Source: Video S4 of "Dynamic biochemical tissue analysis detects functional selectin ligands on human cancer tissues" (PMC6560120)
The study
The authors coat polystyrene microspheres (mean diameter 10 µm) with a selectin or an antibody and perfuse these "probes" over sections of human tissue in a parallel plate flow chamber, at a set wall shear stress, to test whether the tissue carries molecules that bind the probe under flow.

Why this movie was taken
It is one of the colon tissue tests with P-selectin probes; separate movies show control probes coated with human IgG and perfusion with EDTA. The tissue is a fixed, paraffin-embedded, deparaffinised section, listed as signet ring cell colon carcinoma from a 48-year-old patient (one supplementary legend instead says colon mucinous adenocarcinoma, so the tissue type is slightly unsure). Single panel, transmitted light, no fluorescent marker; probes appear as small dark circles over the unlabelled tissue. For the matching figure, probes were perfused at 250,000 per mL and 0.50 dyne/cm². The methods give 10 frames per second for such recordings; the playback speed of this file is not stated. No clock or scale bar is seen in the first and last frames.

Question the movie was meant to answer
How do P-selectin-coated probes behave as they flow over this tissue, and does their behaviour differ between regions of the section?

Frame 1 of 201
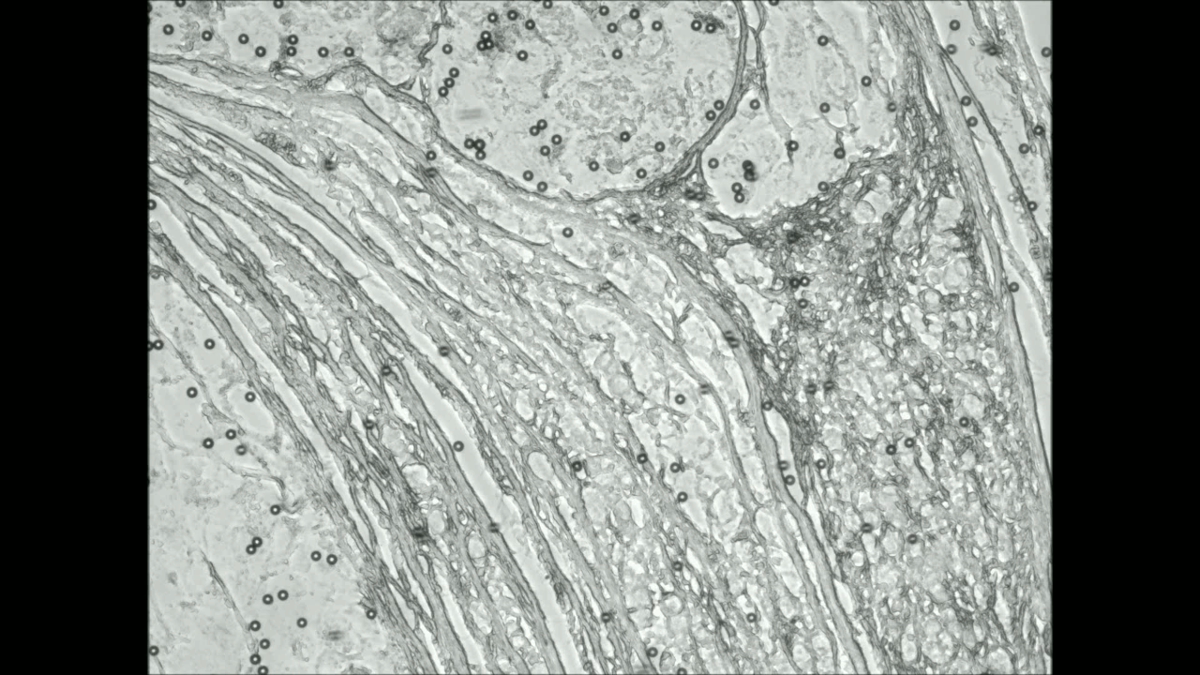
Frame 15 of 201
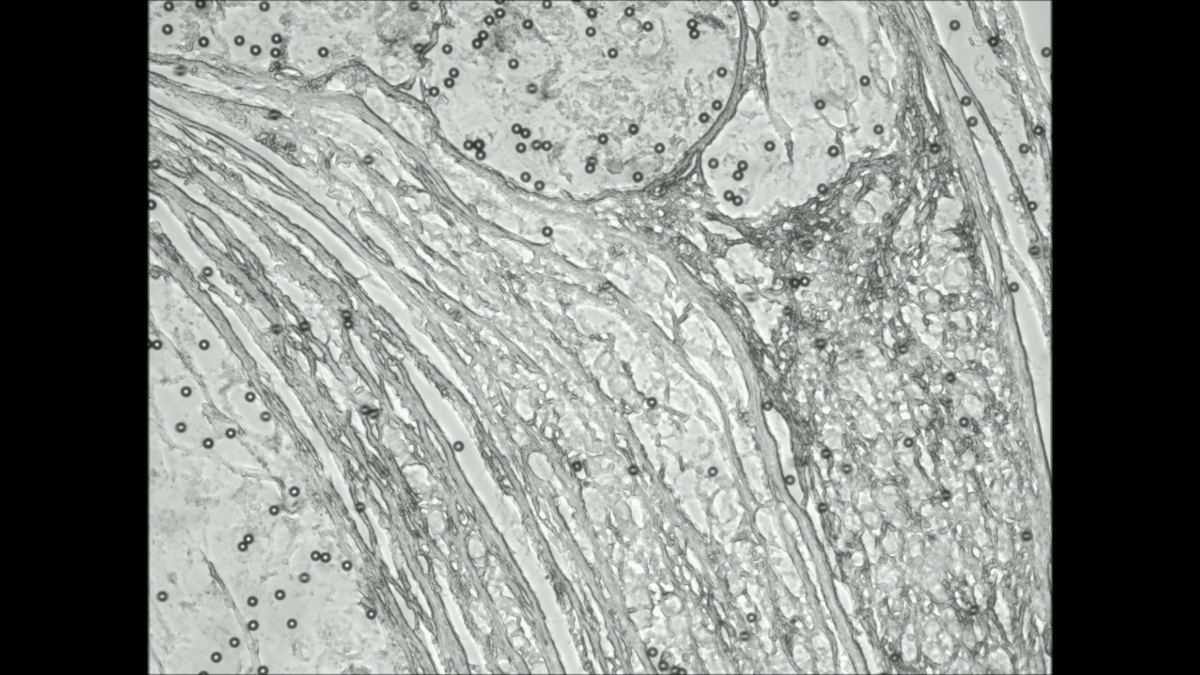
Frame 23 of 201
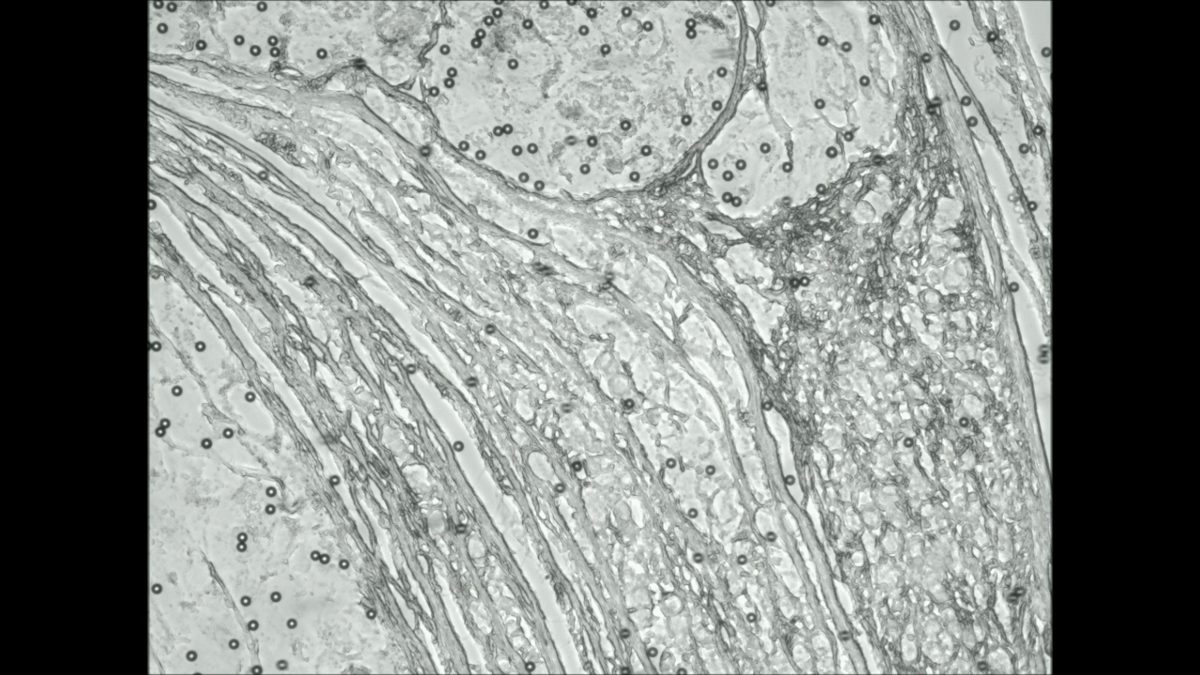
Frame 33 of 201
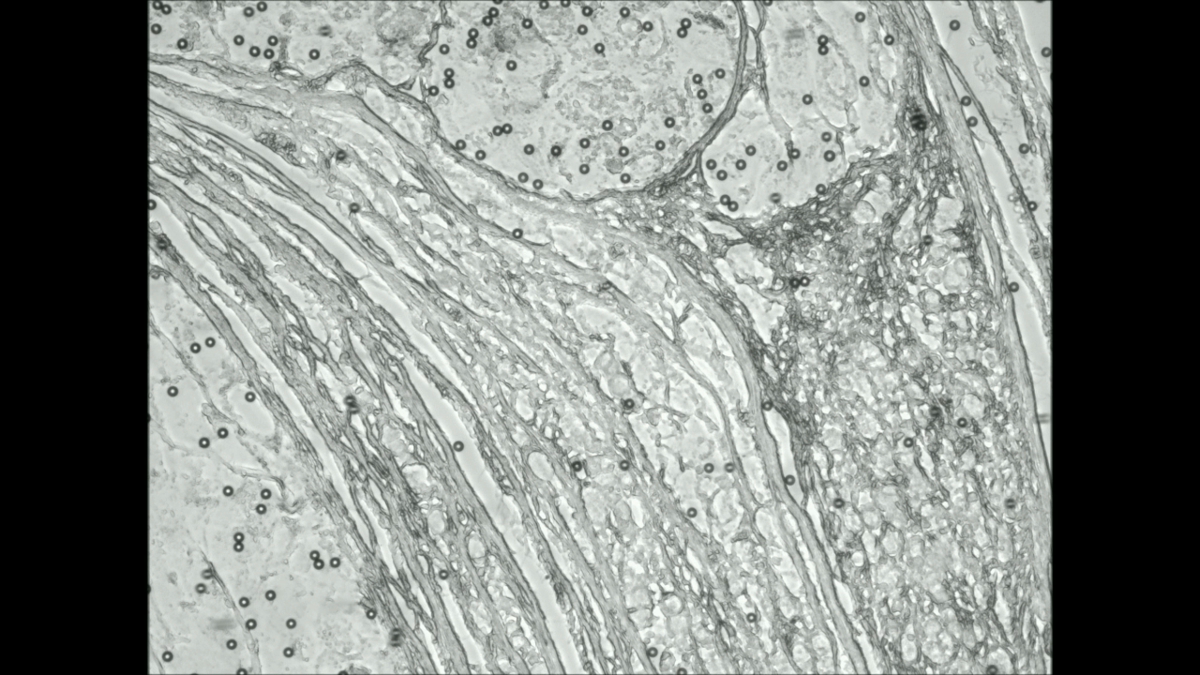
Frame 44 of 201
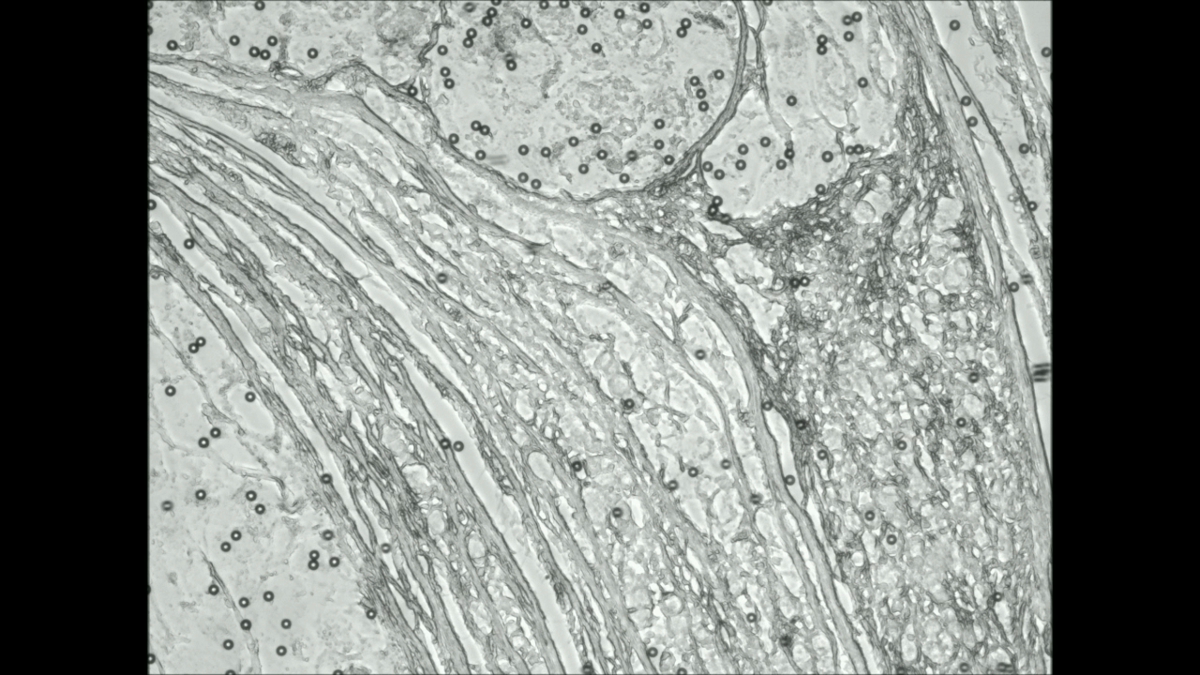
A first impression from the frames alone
One stromal P-selectin probe goes from creeping to permanent arrest and withstands later collisions. The probe advances roughly five diameters over the first 20 or so frames, faster than most pool residents. It then stops by about frame 23 and holds the same place to the end. Other probes come against it or beside it (for example frames 168-172) without moving it. My earlier comparison found it still in place in the EDTA movie, although pool probes left. In leukocytes, rolling gives way to firm arrest through integrins, which this bead lacks. The slow-to-firm change therefore needs another cause: lodging in a recess, slow build-up of nonspecific polystyrene-tissue contact, or a different, calcium-independent binding partner. Selectin-like braking could thus feed a firm population that endpoint counts would score as P-selectin binding.

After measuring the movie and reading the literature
Rolling bead stops at tissue edge and stays
One P-selectin-coated bead rolls slowly across pale tissue, stops at a dark-walled gap and stays there when calcium is removed, as 9 of 12 already-parked beads in this field did; lodging or non-specific sticking is the likeliest cause but was not tested.

First, what cannot be decided. No file gives section height, a slow bead without selectin at this site, or release by salt, detergent or selectin block. So the cause of the arrest is untested.

The event itself is real. One probe starts in the pale patch between two fibrous bands, creeps about 51 pixels, five bead diameters, in 19 frames, makes one 13-pixel hop, and from frame 20 does not move again. Its creep is roughly 17-21 times slower than free beads on the same line, so it counts as rolling by the authors' definition. Beads later overlap it without shifting it, but real collisions are not proven, and the frame-172 bead does not touch it.

In the EDTA movie of the identical field it is in place in all 256 frames. That is less special than it sounded. In the same patch 2 of 6 in-focus beads remain at the end. Across the field, 12 probes parked at the end of the main movie were still there when the EDTA movie began, and 9 stayed; 8 more had left before that movie started, so "held to the end" does not mean permanent.

Lodging is my best guess. The empty site is a pale gap with dark walls at a band edge, and the bead stops against the wall. But several measurements do not help it: the bead's dimming at the last step is ordinary for that background, texture does not predict EDTA resistance, and two other EDTA-resistant beads, one of them oversized, lie on smooth material. About five IgG beads crossed the gap without stopping, but at free speed, so they are not a fair test. Non-specific sticking, a calcium-independent partner, or unusually strong selectin bonds all remain open.

Does it repeat? Five distinct probes crept, stopped and held to the end of the main movie; 2 were present at the start of the EDTA movie and both stayed. Creep-then-stop was not found in the IgG movie of this field (0 in 121 frames).

The warning that firm probes enter the counts is correct but already declared: Methods say counts include rolling, transient and firm adhesion, and Figs 2c and 4c show little left with EDTA. The nearest paper opened, PMC5345883, uses the same assay with L-selectin; what is left as new is only the history of one probe from rolling to EDTA-resistant arrest, plus one similar probe. A few beads sit in the same place in all three movies of this field, so removal between trials was incomplete.

The idea that rolling delivers beads to holds that control beads miss is a hypothesis from two probes.

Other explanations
Calcium-independent specific partner for the coating (P-selectin Fc chimera or blocking protein): fits EDTA persistence and the pit-free cases; nothing separates it from non-specific sticking; untested. ~0.13.
Unusually strong or multivalent selectin bonds that survive brief EDTA: long pauses are normal here and 3 of 12 parked probes were released by EDTA; but bead numbers fall from frame ~160-190 and this bead does not move over the ~70 frames after. ~0.15.
Different probe took over, or tracking error: excluded from frame 5 on except for unresolved overlaps. ~0.05.
Frozen or spliced frames: free beads keep moving around it. ~0.01.
Remainder: unknown.

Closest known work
Nearest, PMC5345883 (opened, passages): same assay with L-selectin beads on colon cancer; tenfold rolling rule, IgG and EDTA controls, EDTA "abolished" adhesion. Left as new here: one probe followed from rolling to arrest and through EDTA, plus one similar probe.
PMC6560120 (source, opened): same beads and tissue; total adhesion, pauses, EDTA residual; no such single-probe history.
PMC5555679 (opened, passages): simulations where hollows in micron-scale relief may slow or trap particles, mainly oblate ones; spheres moved mostly steadily. Only weak support for lodging of a sphere.
PMC2787012 and PMC3392659 (titles and openings only): selectin-coated rigid spheres in simulation; leukocyte arrest after selectin rolling needs integrins.

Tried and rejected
Dimming of the bead centre as a sign of dropping into a pit: rejected, within the normal range for its background. The idea that all neighbours in the patch leave under EDTA: wrong, one at (687,507) stays. Local contrast and bright-gap level did not separate EDTA-resistant from released sites. The EDTA-start census listed 15 of 32 static beads as staying, 12 of 20 outside pools by a rough region rule; that tracker dropped beads that moved a few pixels or were overlapped (it missed (803,162) and (687,507)), so these counts are approximate. A first template tracker lost the probe at frame 17; subtracting the IgG-movie median fixed it. Two trackers gave 19 and 14 creep-then-stop events in the main movie, so identity swaps occur in crowded pools. The (803,162) bead looks larger than normal (ring minimum at 4 rather than 3 px), so it is not a typical probe.

